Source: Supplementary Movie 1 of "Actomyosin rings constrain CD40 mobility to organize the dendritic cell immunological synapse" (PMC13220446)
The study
The authors grow dendritic cells from mouse bone marrow, mature them with LPS, and place them on coated glass that stands in for a T cell. They study the receptor CD40 and the cytoskeleton at the contact, called the immunological synapse.

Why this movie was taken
It follows CD40 live in one cell, to complement images of fixed cells. The cell expresses CD40 tagged with mGFP (introduced by lentivirus). The glass carries anti-MHCII antibody, which triggers synapse formation, and CD40L, the ligand of CD40. Cells were added just before imaging. TIRF microscopy shows only fluorescence very close to the glass. Single panel, one channel, shown in inverted grey: darker means more CD40-mGFP signal. One frame every 30 s, 61 frames; the printed clock runs from 00:00:00 to 00:30:00 (h:min:s), i.e. 30 min. 37 °C, 5% CO₂. Scale bar 20 µm.

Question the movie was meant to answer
How is CD40 distributed across the contact with the coated glass, and does this distribution change over time?

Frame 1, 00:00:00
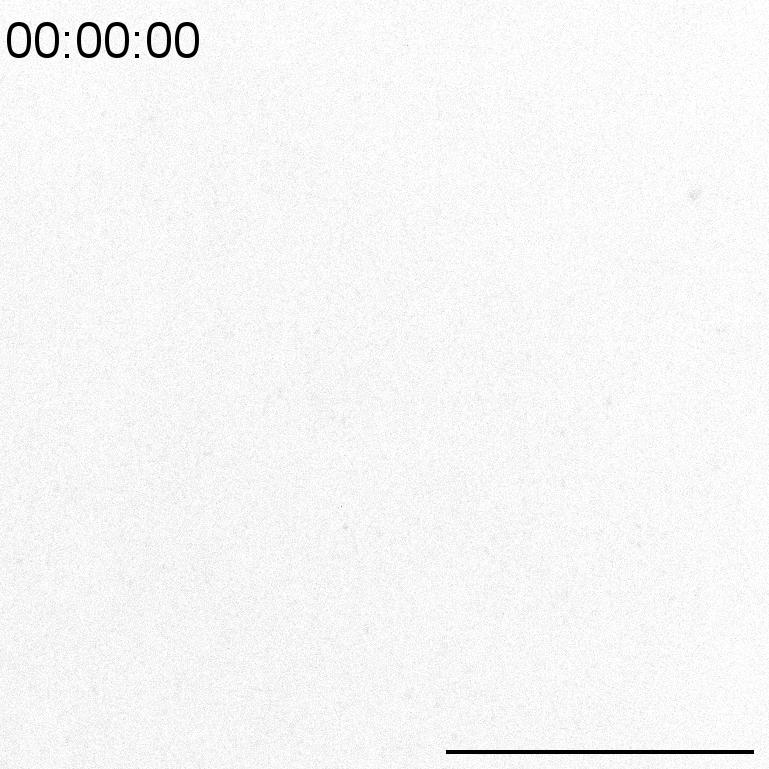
The system is a mature mouse dendritic cell meeting a surface that imitates a T cell. LPS-matured dendritic cells display peptide-loaded MHCII, which T cell receptors read, and CD40, a TNF-receptor family member. CD40L on an activated helper T cell engages and clusters CD40; in other work this recruits TRAF adaptors and drives NF-κB signalling, which supports dendritic cell survival, cytokine secretion and co-stimulation. Here anti-MHCII antibody on the glass stands in for T cell receptor engagement, and immobilised CD40L offers CD40 its ligand. The dendritic cell's actin cytoskeleton probably shapes the contact and could move receptors within it, while ligand binding could trap CD40 where membrane first touches. The movie tests where CD40-mGFP settles as the contact forms and whether it later redistributes.

At time zero no dendritic cell has yet made a detectable contact: the field holds only near-uniform background and a few faint specks, with no cell-shaped footprint of CD40-mGFP. Because TIRF excites only the first hundred or so nanometres above the glass, the cell may still be settling through the medium, carrying CD40 out of reach. The specks are too sparse and weak to be assigned to cell-borne CD40. This empty surface provides a baseline from before contact.

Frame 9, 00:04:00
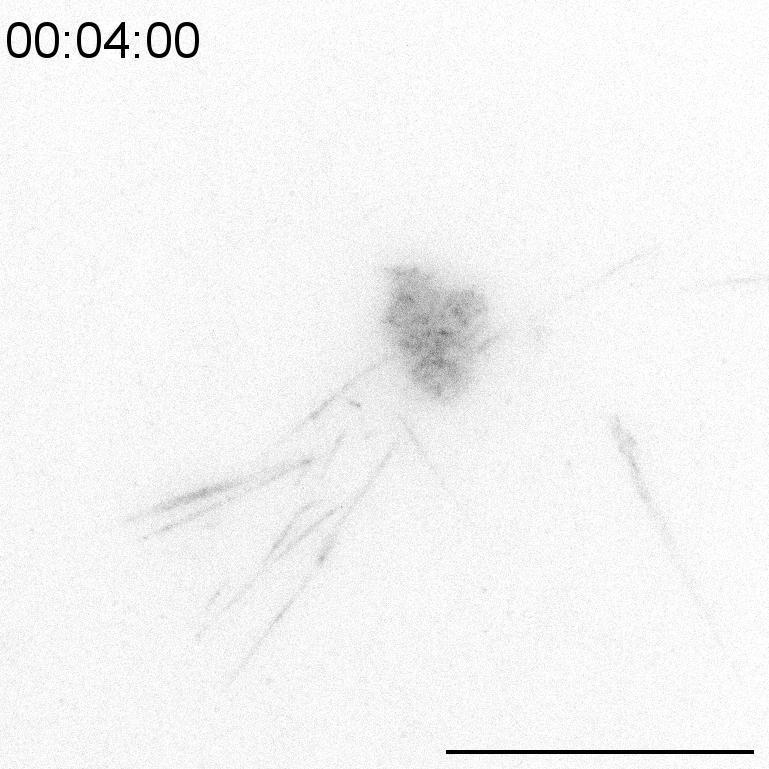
The dendritic cell lands and starts building its contact, first through long, thin processes and a few small patches beneath the cell body. Processes reaching almost 20 µm from the body appear within a minute, probably too fast for new growth alone, so existing extensions of the mature cell are likely settling onto the coated glass. They then reach further, and their broken traces suggest that they touch only in stretches. One process above the body fades, so some early contacts are not kept.

Under the body, separate patches expand and merge between about 2 and 3.5 min into one irregular footprint, now roughly 7 by 9 µm. Anti-MHCII and CD40L binding probably help pull this membrane down, with actin remodelling flattening it. CD40-mGFP is mottled across the footprint, with no clear ring or single central cluster. Without a membrane marker, the rising signal may report closer membrane as much as CD40 recruitment.

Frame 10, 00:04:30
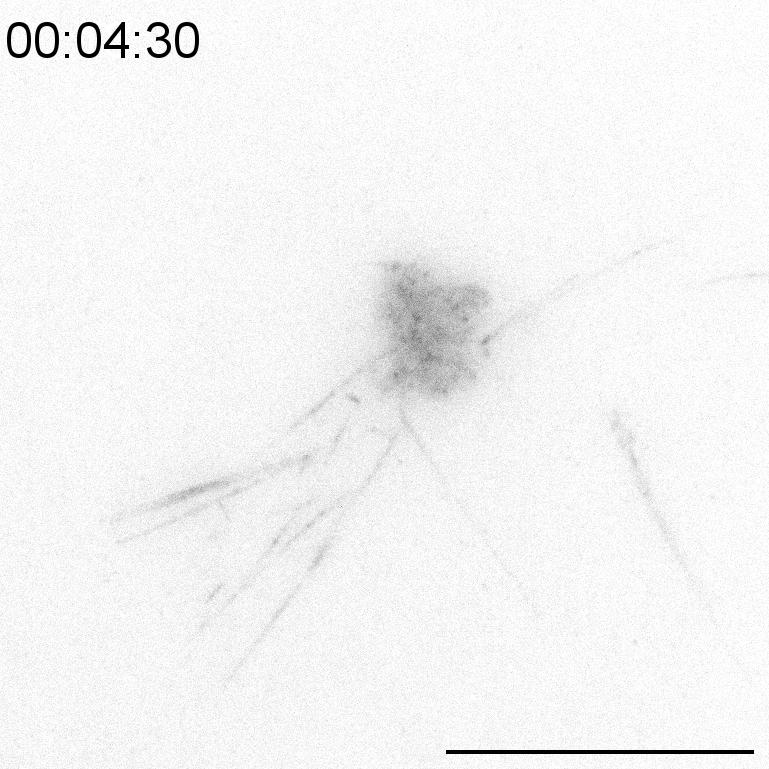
The dendritic cell is converting patchy touchdown into a broader, more continuous contact. Its footprint, which tapered at the lower end 30 s ago, has filled out there on both sides and is now nearly square, while its upper edge has hardly moved. This probably reflects local membrane spreading, with actin pushing and ligand binding holding each new stretch, rather than movement of the whole cell.

The processes are also being drawn into contact. A thin one below the body lengthens in view from about 6 to 16 µm, again probably too fast for growth alone and more consistent with an existing extension zippering onto the glass. The process on the opposite side from the main fan is now traceable almost back to the body, with a small CD40-mGFP-rich spot near its base.

Within the footprint, the CD40-mGFP spots have rearranged but remain scattered, with no ring or stable centre: contact area is growing without clear sorting of the receptor.

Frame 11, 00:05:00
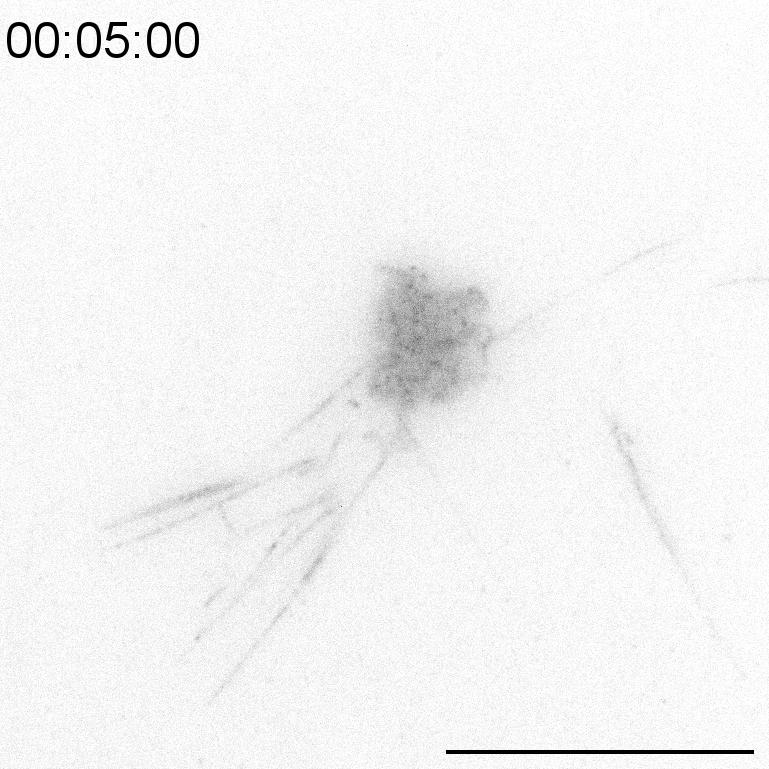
The dendritic cell is now filling in the junctions between its body and its processes, while the footprint itself grows only slightly. Below the body, where two thin processes met at 4:30, membrane has spread into a small triangular web about 2-3 µm across. On the opposite side from the fan, the CD40-mGFP spot at the process base is now joined to the body by a curved edge that narrows the earlier gap. This probably reflects actin-driven spreading of thin sheets between existing adhesions, though membrane already overhead could simply have settled.

The long process that zippered down below the body has largely faded beyond its base, so its contact was not secured; detachment is likelier than bleaching because neighbouring processes persist. Within the fan, a new strand about 6 µm long comes into contact.

CD40-mGFP remains in scattered, shifting spots under the body, still without a ring or centre.

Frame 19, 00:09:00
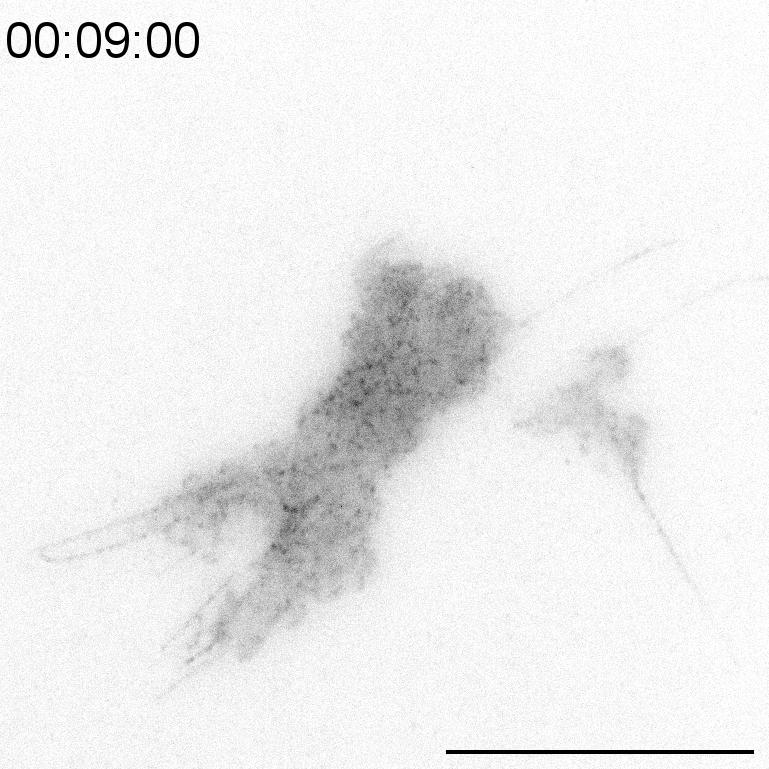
The dendritic cell now spreads broad sheets over the scaffold of its fan of processes. A faint sheet touches down among the processes at 5:30, linked to the body only by a still fainter veil, and the junction fills to a continuous contact by 6:00-6:30. The contact then advances along the processes in two prongs, reaching about 30 µm long, while the original body footprint stays in place. Actin-driven lamellipodia probably push this growth, with the anchored processes as tracks and ligand binding holding new membrane down.

Two neighbouring fan strands now join in a hairpin at their tip, about 4 µm further out, so they may be the edges of one flat extension rather than separate processes.

Across the gap, another sheet grows at the base of the isolated process; it could belong to this cell, bridged out of TIRF range, or to a second one.

CD40-mGFP enters new sheets weakly, then gains distinct puncta, densest in the older footprint and where the prongs diverge. This may reflect ligand-driven clustering or closer apposition; no ring or single central cluster has formed.

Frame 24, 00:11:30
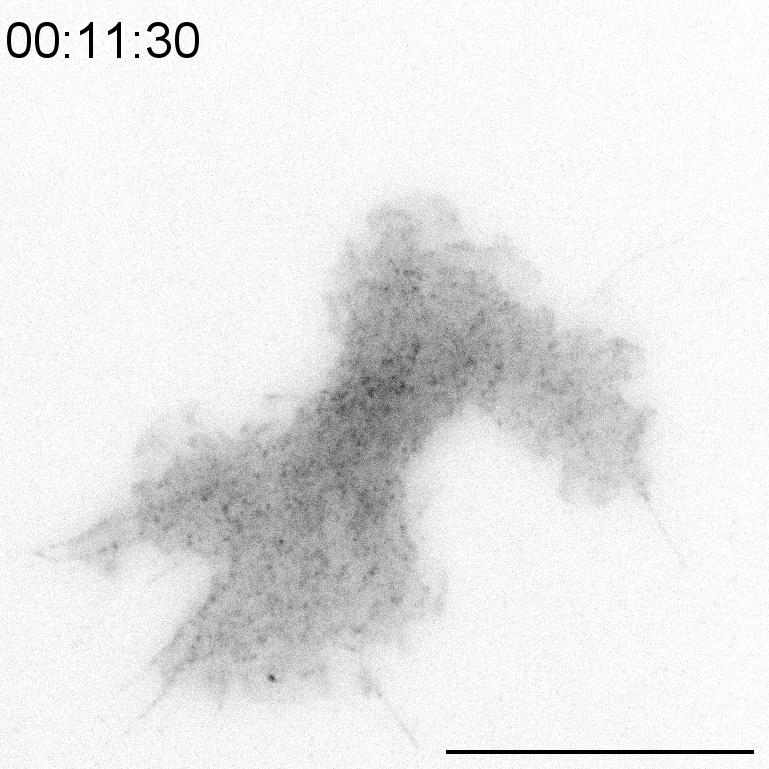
The dendritic cell is joining its separate contacts into one and spreading outward on most sides. By 9:30 a bridge connects the body to the sheet across the gap; it then widens into a broad arm. This favours one cell, with membrane between the two previously out of TIRF range, though contact between two cells is not formally excluded.

Around 10:30, thin sheets extend beyond the lower prong and upper body, in places touching at a faint outer rim before the membrane behind it. By 11:30 these gaps have largely filled and the lower prong is about 6 µm wider than at 10:30, suggesting actin-driven lamellipodia that land edge-first and are then pulled down by ligand binding. The space inside the hairpin also fills, supporting a flat extension. Most distant processes fade or shorten, probably by detaching or retracting, though a new one touches down beyond the lower prong at 11:00.

CD40-mGFP puncta now populate the newer areas, but signal remains strongest in the older central contact and weakest at fresh margins. At 11:30 one much more intense CD40-rich spot appears within 30 s in the membrane just laid down near the lower margin, perhaps a CD40 compartment or a dense cluster caught on the glass. The broad central gradient could reflect longer CD40L engagement or closer membrane; there is still no ring or compact central cluster.

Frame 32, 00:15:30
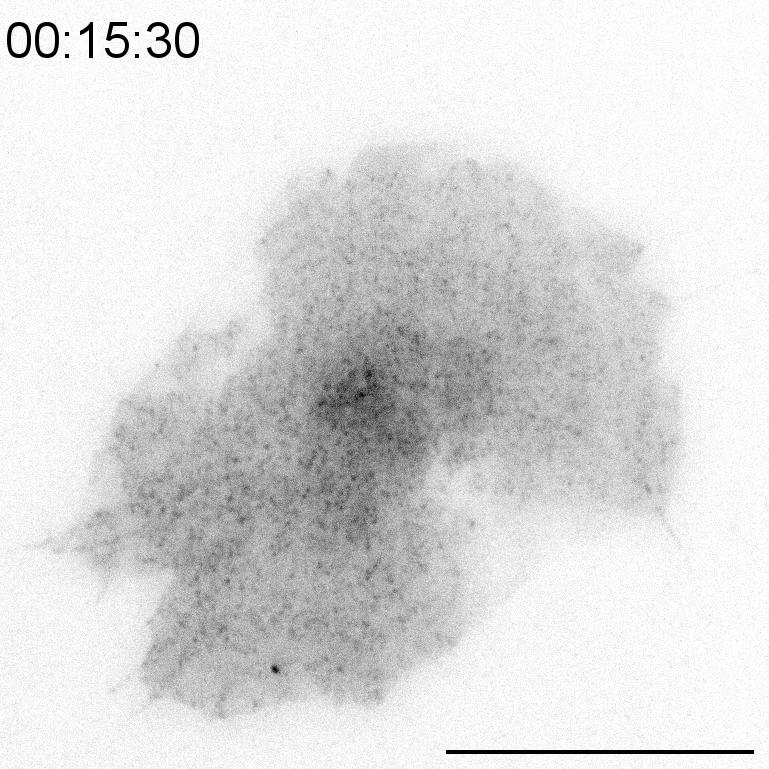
The dendritic cell is closing the bays between its lobes and, for the first time, concentrating CD40 centrally. Its branched contact grows from about 540 to 930 µm² and becomes a broad footprint roughly 40 µm across. A faint sheet across the upper bay at 13:00 is partly lost by 13:30, then the gap narrows again. In the opposite bay, a thin sheet spans the lobes by 14:30, touching first along its smooth outer edge with weaker contact nearer the body. Actin probably drives these lamellipodia, with ligand-bound lobes as anchors. The broad continuity further favours a single cell.

From about 13:30, the strongest CD40-mGFP changes from an elongated band into a compact, uneven cluster about 5 µm wide by 15:00-15:30, while the older upper lobe pales. This argues against engagement time alone setting the gradient. A weaker second patch stands beside it at 14:30-15:00 across a narrow paler strip. Outside the cluster, much of the punctate pattern keeps its place from frame to frame, with no measurable inward drift, so puncta sweeping to the centre cannot be the main route. A mobile unclustered pool, local delivery of CD40 vesicles or closer central membrane could raise the centre. There is no clear ring, so sorting is partial.

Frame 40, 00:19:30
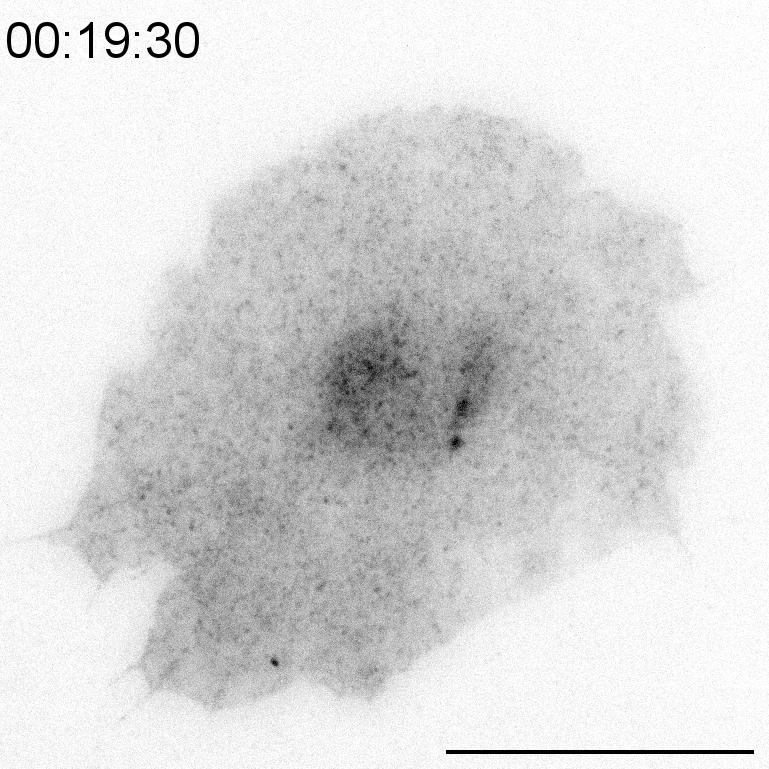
The dendritic cell is finishing its spread and sorting CD40 more clearly into the centre. The upper bay closes first: a sheet encloses a small untouched pocket at 16:00, which fills by 17:00. The opposite bay fills more slowly and patchily, under a smooth edge strung between two lobes, consistent with membrane under tension between anchors. The footprint becomes a filled, rounded oval of about 44 by 32 µm, while the upper margin advances only a few micrometres.

From about 18:00 the central CD40-mGFP cluster becomes a better-bounded domain, roughly 7 by 9 µm, as the tail toward the lower lobes pales. Bleaching could dim the whole cell but would not sharpen this contrast. Peripheral puncta still hold their places rather than streaming inward, so the central gain more likely draws on mobile, unclustered CD40, vesicle delivery or closer membrane.

By 19:00 a second CD40-rich streak emerges beside the domain, where only a faint patch lay, and the paler strip between them sharpens. Within the next 30 s its lower end intensifies into two bright foci, the lowest a round spot. That speed suggests local vesicle delivery or closer membrane apposition. Scattered puncta persist outside, and there is no closed ring.

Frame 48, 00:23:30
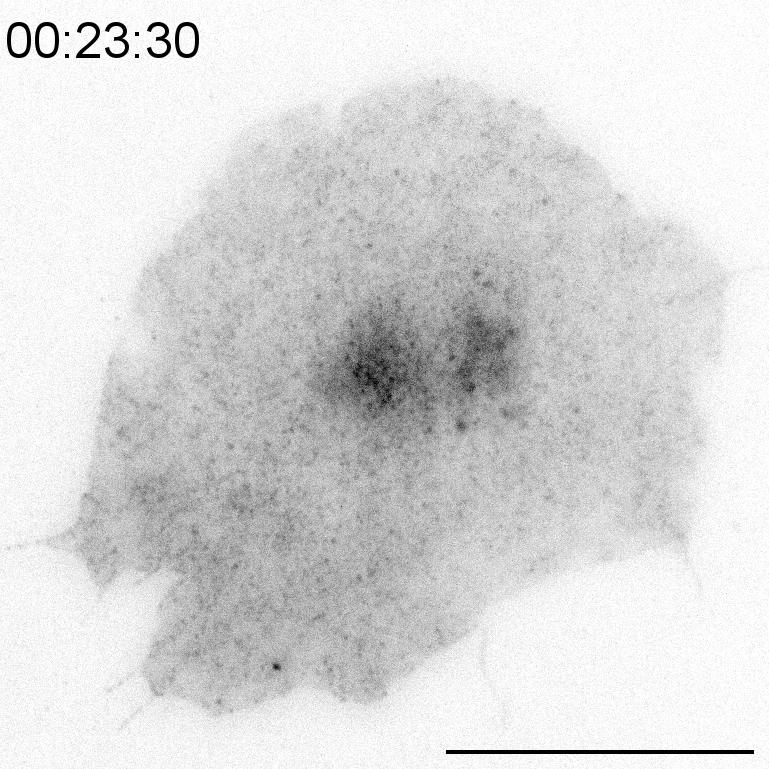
The dendritic cell is nearly done spreading and now organises its central CD40 into two neighbouring domains. The main domain tightens as its lower part pales progressively from about 21:00 to 23:30, leaving a core about 5-6 µm across. The adjacent streak stays narrow until about 22:00, then broadens into a punctate patch about 4 µm wide by 23:00-23:30. A paler strip 1-2 µm wide still separates them, so they have not merged into a single centre. The round spot at the streak's lower end persists throughout, shifting about 1-1.5 µm toward it, like a CD40-carrying compartment kept near the membrane.

Gradual broadening fits continued vesicle delivery or capture of mobile CD40, but closer membrane could contribute; the strip may be membrane held slightly higher or a cytoskeletal barrier. Whether CD40 moves between the domains cannot be resolved.

The upper and side margins advance about 1-2 µm, locally up to 4 µm, with small notches, probably through continuing actin-driven protrusion, and the opposite bay becomes more uniform. The lower lobes stay anchored, and the intense CD40-mGFP spot there moves by no more than about 0.1 µm. Weaker peripheral puncta are similarly fixed, so much of the clustered CD40 is probably trapped on the glass. There is still no closed ring.

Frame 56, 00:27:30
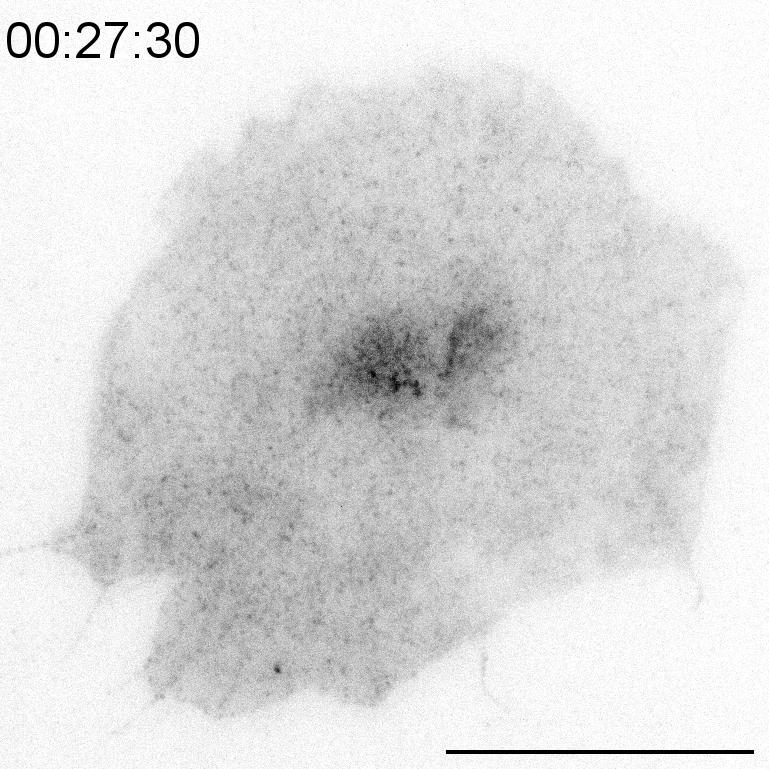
The dendritic cell has almost stopped spreading, and remodelling now lies mainly within its central CD40 domains. The outer margins gain at most about 1-2 µm and the contact area under 4%. A notch in one side closes, the opposite side straightens, and the upper edge becomes finely serrated, probably through local protrusion and retraction.

The two domains draw closer without merging: the gap narrows to about 1 µm at its lower end as the second domain develops a sharper, slanted inner edge. By 25:30 the main domain's strongest CD40-mGFP puncta form an irregular row near its lower border, still present at 27:30. Local actin forces or motors may be packing CD40 there, but vesicle delivery or closer membrane could also do so.

The round spot below the second domain stays bright until 25:30, then by 26:00 drops within 30 s to a weak residue at the same site. A CD40-carrying compartment moving slightly away from the glass would leave such a residue; partial fusion is also possible. By contrast, the lower-lobe spot stays put but dims by about a quarter, somewhat more than the contact around it, so trapping plus bleaching explains most but perhaps not all of the change. Weaker puncta remain throughout the periphery and hold their positions, so central enrichment is stable but incomplete, without a closed ring.

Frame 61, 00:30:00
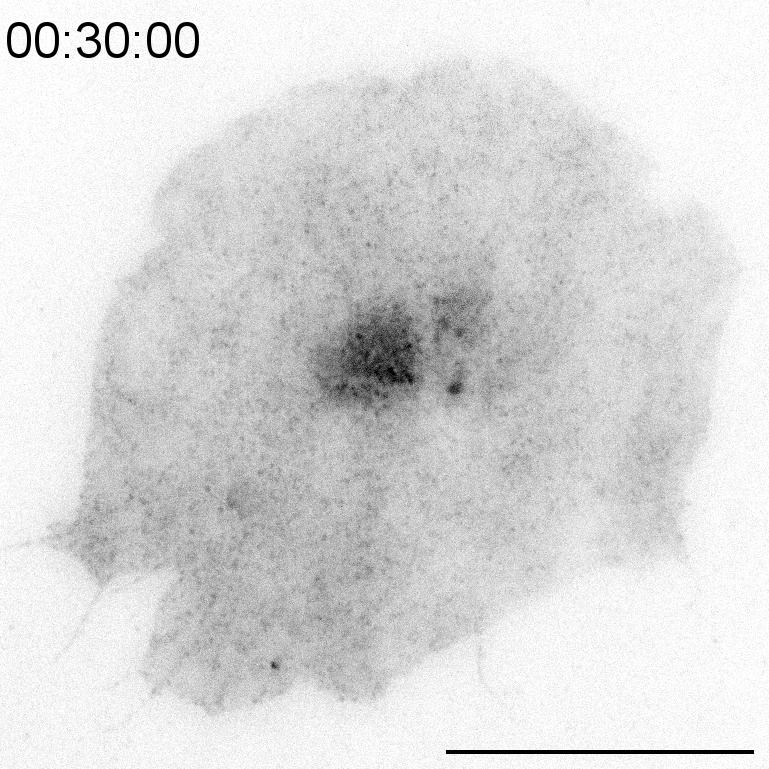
The dendritic cell ends the movie with a nearly settled contact and one dominant CD40 centre. The main domain's row of puncta shortens to its inner lower corner by 29:00, and by 30:00 strong CD40-mGFP fills a compact core about 5 µm across. The second domain loses its slanted edge and pales to loose puncta, still separated by a strip about 1 µm wide. Bleaching alone cannot explain these opposite trends; transfer between domains is possible but unseen, as are internalisation or membrane lifting.

The spot below the second domain brightens again at 28:00, within about half a micrometre of where it faded, strengthens by 29:00-29:30 while shifting about 1 µm toward the domain, then weakens. This suggests one CD40-carrying compartment repeatedly approaching the membrane, rather than one simple fusion.

The upper margin smooths and gains up to 2 µm locally, while the lower-lobe spot barely moves. Over 30 min, CD40 therefore shifts from scattered to centrally enriched, with many peripheral puncta remaining in place and no closed ring. The mechanism is unresolved without an actin, microtubule or membrane marker, but stationary peripheral puncta argue against bulk inward sweeping of clustered CD40.

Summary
The mature dendritic cell uses anti-MHCII and CD40L on the glass as a substitute T cell, spreads a contact and reorganises CD40 within it. No cell is in TIRF range at 00:00:00. By 4:00 long processes and a small footprint under the body have touched down. From 5:30 thin sheets spread among the processes, and by 9:30 a bridge joins the separate contact across the gap. Between 11:30 and 19:30 the cell closes the bays between its lobes, doubling its area from about 540 to 1,100 µm², then adds only a few micrometres at its margins, ending about 45 by 37 µm. Actin-driven protrusion and ligand binding probably power this.

CD40-mGFP begins as scattered spots and stays strongest in older contact until about 13:30. It then condenses into a compact cluster by 15:30 and a bounded central domain from 18:00. A second domain, foreshadowed by a weak patch at 14:30, emerges by 19:00, broadens by 23:30 and pales by 30:00, leaving one dominant core about 5 µm across. Peak central signal rises from about 2.3 to 4 times the footprint median between 11:30 and 24:30. Peripheral puncta stay in place, so a mobile pool, local vesicle delivery or closer membrane are likelier sources than puncta sweeping inward.

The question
The movie answers the question clearly for this one cell: CD40 is unevenly distributed, and its distribution changes. At 5:00 CD40-mGFP is scattered under the body. At 11:30 it forms puncta everywhere, with a broad, elongated enrichment in the older contact. At 15:30 it has gathered into a compact central cluster, at 23:30 into two adjacent domains, and at 30:00 into one dominant core beside a weaker patch. Many puncta remain peripheral and no closed ring forms.

The evidence is only partial on cause. This movie has no membrane marker, so closer apposition could raise the central signal, and no CD40L-free comparison. The study's photobleaching movies give one: before bleaching, a cell on anti-MHCII plus CD40L has a central CD40 patch, whereas a cell on anti-MHCII alone is palest centrally and strongest at its rim. This supports a role for CD40L, but it rests on one displayed cell per condition.

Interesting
First, CD40 centralises although its ligand is presumably immobile, while peripheral puncta hold their pattern for at least 5 min without measurable inward drift, and one lower-lobe spot moves less than about 0.5 µm from 11:30 to 30:00. In the study's LifeAct movie, actin in the outer contact of another cell flows inward, at least about 0.2 µm per minute, and hardly moves at the centre. Clustered CD40 may therefore be held on CD40L and slip against the flow, while a mobile pool feeds the centre. In the photobleaching movies, a strip through the centre regains only about half its signal in 15 min with CD40L (about 70% after allowing for loss elsewhere), against about 90% without, which fits trapping. Confidence is high for the stationary puncta, moderate for trapping. Two-colour imaging of actin and single CD40 molecules in one cell would test it.

Second, the central domains stay separated by a 1-2 µm strip, and a spot near the second, present from 19:30, fades to a weak residue by 26:00 and brightens again at 28:00 at nearly the same place. A cytoskeletal barrier or raised membrane could separate the domains, and a CD40 compartment could be moving to and from the surface. Confidence is moderate for the separation and low for trafficking. A membrane dye, a microtubule marker and faster imaging of pH-sensitive CD40 would help.

Third, processes touch first and sheets later fill between them, suggesting a scaffold for spreading. Confidence is high for the order, low for causality. Laser-cutting processes or briefly inhibiting Arp2/3 or formins could test it.

